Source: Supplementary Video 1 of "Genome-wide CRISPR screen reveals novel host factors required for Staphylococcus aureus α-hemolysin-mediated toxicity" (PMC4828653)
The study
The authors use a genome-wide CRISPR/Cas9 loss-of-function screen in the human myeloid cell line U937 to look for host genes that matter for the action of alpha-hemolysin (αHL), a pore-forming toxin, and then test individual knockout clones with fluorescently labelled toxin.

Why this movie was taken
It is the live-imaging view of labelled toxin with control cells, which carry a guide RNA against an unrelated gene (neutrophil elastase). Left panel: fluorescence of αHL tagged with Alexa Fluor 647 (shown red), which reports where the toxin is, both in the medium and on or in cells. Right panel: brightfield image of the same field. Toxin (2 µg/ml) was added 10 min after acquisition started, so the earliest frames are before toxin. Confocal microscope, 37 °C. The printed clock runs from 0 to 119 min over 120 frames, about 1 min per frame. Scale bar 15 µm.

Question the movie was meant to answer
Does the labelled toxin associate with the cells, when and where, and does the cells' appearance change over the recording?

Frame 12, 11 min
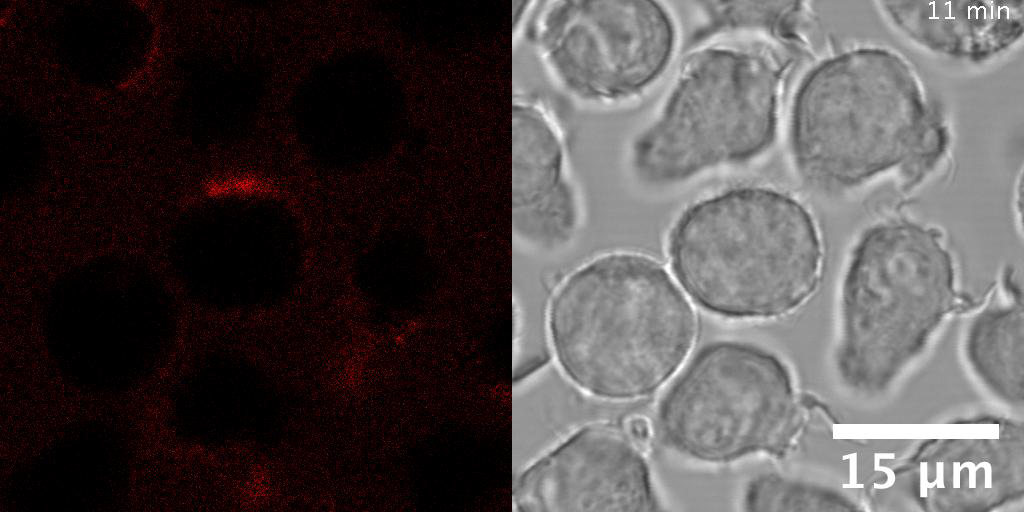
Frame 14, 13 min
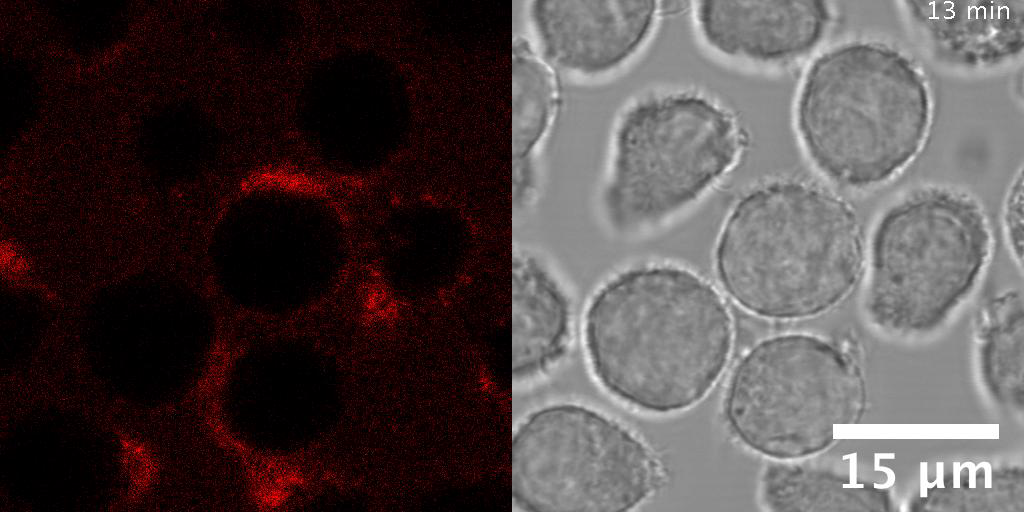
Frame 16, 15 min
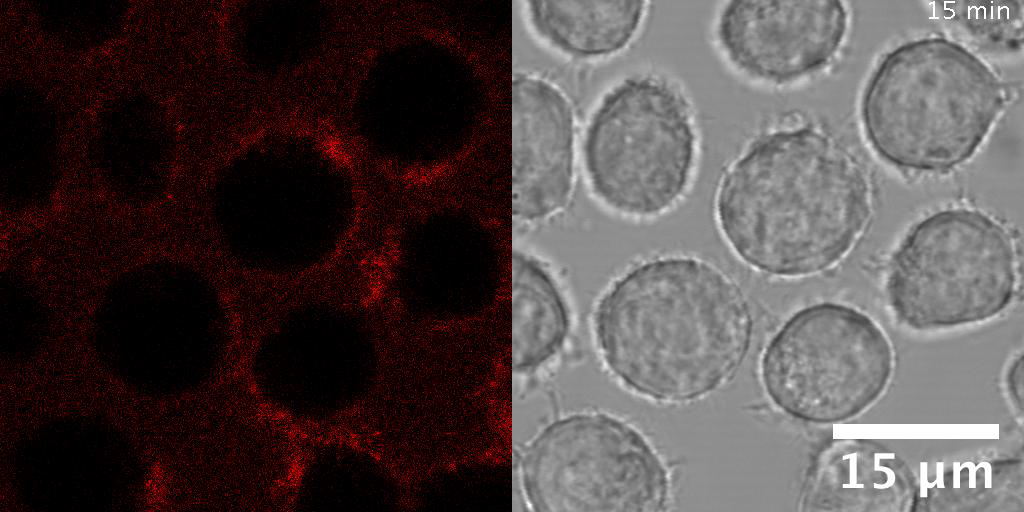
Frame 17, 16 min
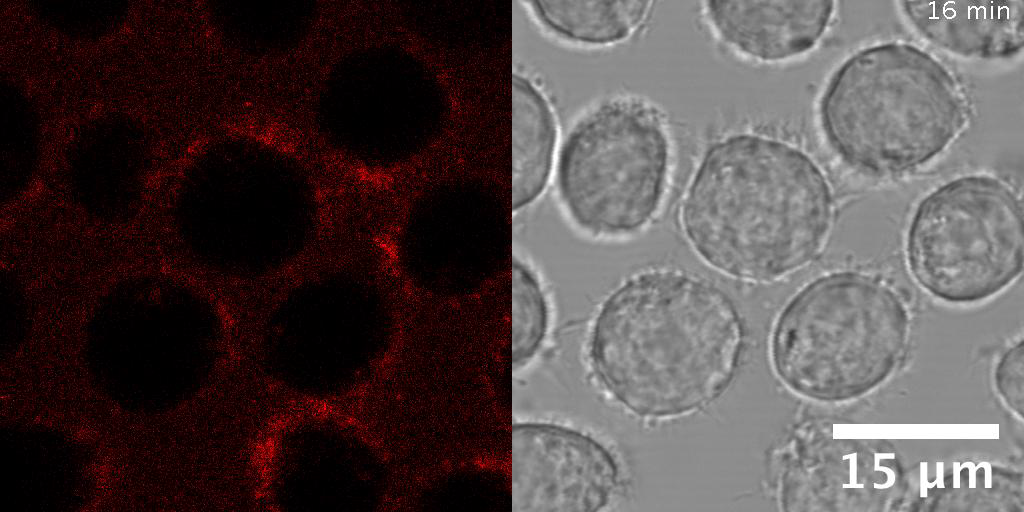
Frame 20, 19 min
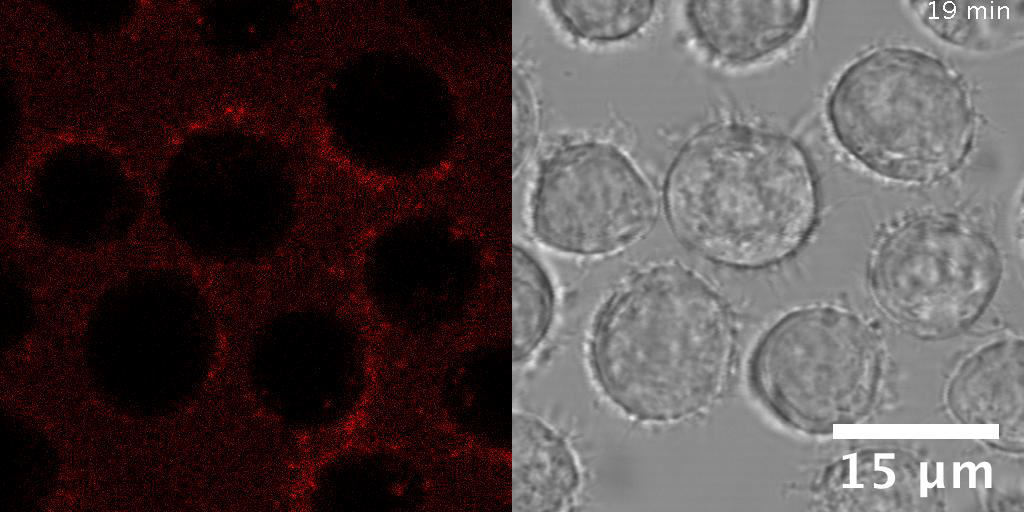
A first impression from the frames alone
Surface αHL excess peaks within minutes, then disappears while free toxin is still rising. Seen: bright arcs and crescents at cell margins from 11 to 18 min break into dots by 19-22 min. Broad rims do not return, although the medium signal keeps climbing to about 34 min and puncta appear inside outlines. Simple equilibrium binding would predict rims that hold or grow. Inference: toxin-bound receptor may be internalised, shed or cleaved faster than it is replaced, leaving the surface less able to bind toxin. A brighter medium could also hide a constant rim, and retraction of folded membrane could spread it.

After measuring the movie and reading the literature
Toxin coat on cells fades within minutes
In six of six tracked human myeloid cells, fluorescent staphylococcal alpha-toxin brightens the cell edge within about ten minutes and then much of that edge signal is lost, while toxin spots appear inside the cell outlines and the surrounding fluid gets brighter.

The missing tests come first: there is no inhibitor, membrane dye, z-stack, surface ADAM10 time course, second pulse or second movie. The movie can show where signal goes, not why.

Labelled alpha-hemolysin appears in frame 11 and soon forms arcs, often on one side of a cell and just outside its smooth outline. Pooled edge signal above medium rises from 0.7 to 10.0 by frames 15-19, then falls to 6.4 at frames 23-26 and 3.2 at 36-45, while medium climbs from 14 to about 58 near frame 51. The fall occurs in 6 of 6 tracked cells, against far medium, local medium, and by bright-minus-dim sectors. A remnant stays, so the signal fades rather than disappears, and allowing for a dark halo around cells the loss is about 40-70%.

A brighter background does not hide the rim. Real early rims pasted on late-medium noise were recovered at 8.5-10.7, against 2.6-3.8 in real late frames and about zero in blanks. A constant halo deficit of about 29% of medium or more would be needed to cancel the fall; dim sectors suggest at most about 6%, though they may carry some toxin.

Uptake is the best explanation, at about 70%. Rims break into dots, interior spots are brighter later in 6 of 6 cells, and they appear before the rim is half lost in 5 of 6. Against it, the lower-left cell shows the reverse order, interior signal fluctuates strongly in the right, left and upper-right cells, and noise-scaled increases in these three are small. One focal plane could explain that, but prevents a balance of toxin lost and gained. Cap spreading and rounding probably contribute: sector contrast falls as they predict, but the mean round the margin falls too. Shedding and bleaching are not excluded. Part of the medium rise may be optical.

The source paper already gives this account. The video legend says binding within minutes and later internalisation. Fig. 4c shows toxin and ADAM10 at the edge at 5 min and inside at 30 min, and the text says so. Its colocalisation table changes little between these times and reports Costes p as 1.0. PMC7996177 reports toxin uptake in airway cells, with loss over hours in only one of three lines.

What remains is a minute-scale curve from six control cells and the observation that the rim does not refill. Self-limiting binding through receptor loss is a possible reading, at about 30%, and untested. A second toxin colour at 30 min with surface ADAM10 staining would decide it. The result is real, largely already reported, and of low interest.

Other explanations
(a) Brighter medium hides a constant rim. FOR: medium doubles. AGAINST: pasted rims recovered; 6 of 6 fall by a halo-insensitive measure. Under 5%. (b) Cap spreading, rounding and retraction of folds. FOR: narrow early arcs broaden and polarised cells round up; bright-minus-dim sector contrast falls in 6 of 6, as spreading predicts. AGAINST: excess averaged round the whole margin also falls in 6 of 6; fine projections remain in brightfield at frames 27-31 (by eye). Likely contributor; main cause about 12%; a membrane dye is the missing test. (c) Vesicle shedding or ADAM10 ectodomain loss. FOR: loose specks outside cells. AGAINST: nothing measured either way. About 8%. (d) Bleaching of bound dye. FOR: medium dye exchanges, bound dye does not. AGAINST: pooled interior puncta persist to about frame 115, but refilling could mask bleaching and upper-right spots do fade. About 5%. (e) Focus drift. FOR: central cell changes brightfield contrast at frames 21-24, and the medium step at frames 26-33 could be optical. AGAINST: field sharpness stable, 2.2-2.6 from frame 13 to 49; six cells decline gradually. About 5% for the rim; larger for the medium, so 'free toxin rising' is apparent only.

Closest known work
Nearest is the source, PMC4828653 (opened): same toxin, dose and control cells; edge at 5 min, inside at 30 min, with ADAM10. Left as new: only the minute-by-minute curve and the failure of the rim to refill. PMC7996177 (opened, passages): airway lines internalise alpha-toxin heptamers; S9 cells lose them over 1-8 h after a pulse; 16HBE and A549 do not. Same toxin and uptake idea; different cells, time scale and assay; it cites Husmann 2009, not read. PMC4848622 (opened, passages): ADAM10 surface level governs toxin response in THP-1 monocytes, lowered by an inhibitor over 20 h; no toxin-driven uptake in the passages read. PMC3320606 and PMC6215411 (abstract openings only): other pore toxins, with and without endocytic clearance.

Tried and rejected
First segmentation failed at frames 13-15, replaced by a check. Trailing-pole binding: cosines between movement and cap direction are mixed in sign with field shifts up to about 40 px, so not supported; by eye the right-hand cell has its cap opposite its ruffles in frames 12-13, 1 cell only. Searches on toxin or ADAM10 at the uropod gave no match. My earlier statement that the fall begins while medium is almost flat is narrowed: pooled medium rises about 9% from frames 15-19 to 20-22 while rim falls 10.0->8.9, and about 24% by frames 23-26 when rim is 6.4. My earlier 'threefold' loss is narrowed to about 40-70% because of possible halo deficit. The earlier fixed-threshold interior sums are partly inflated by rising haze, so noise-scaled values were added.

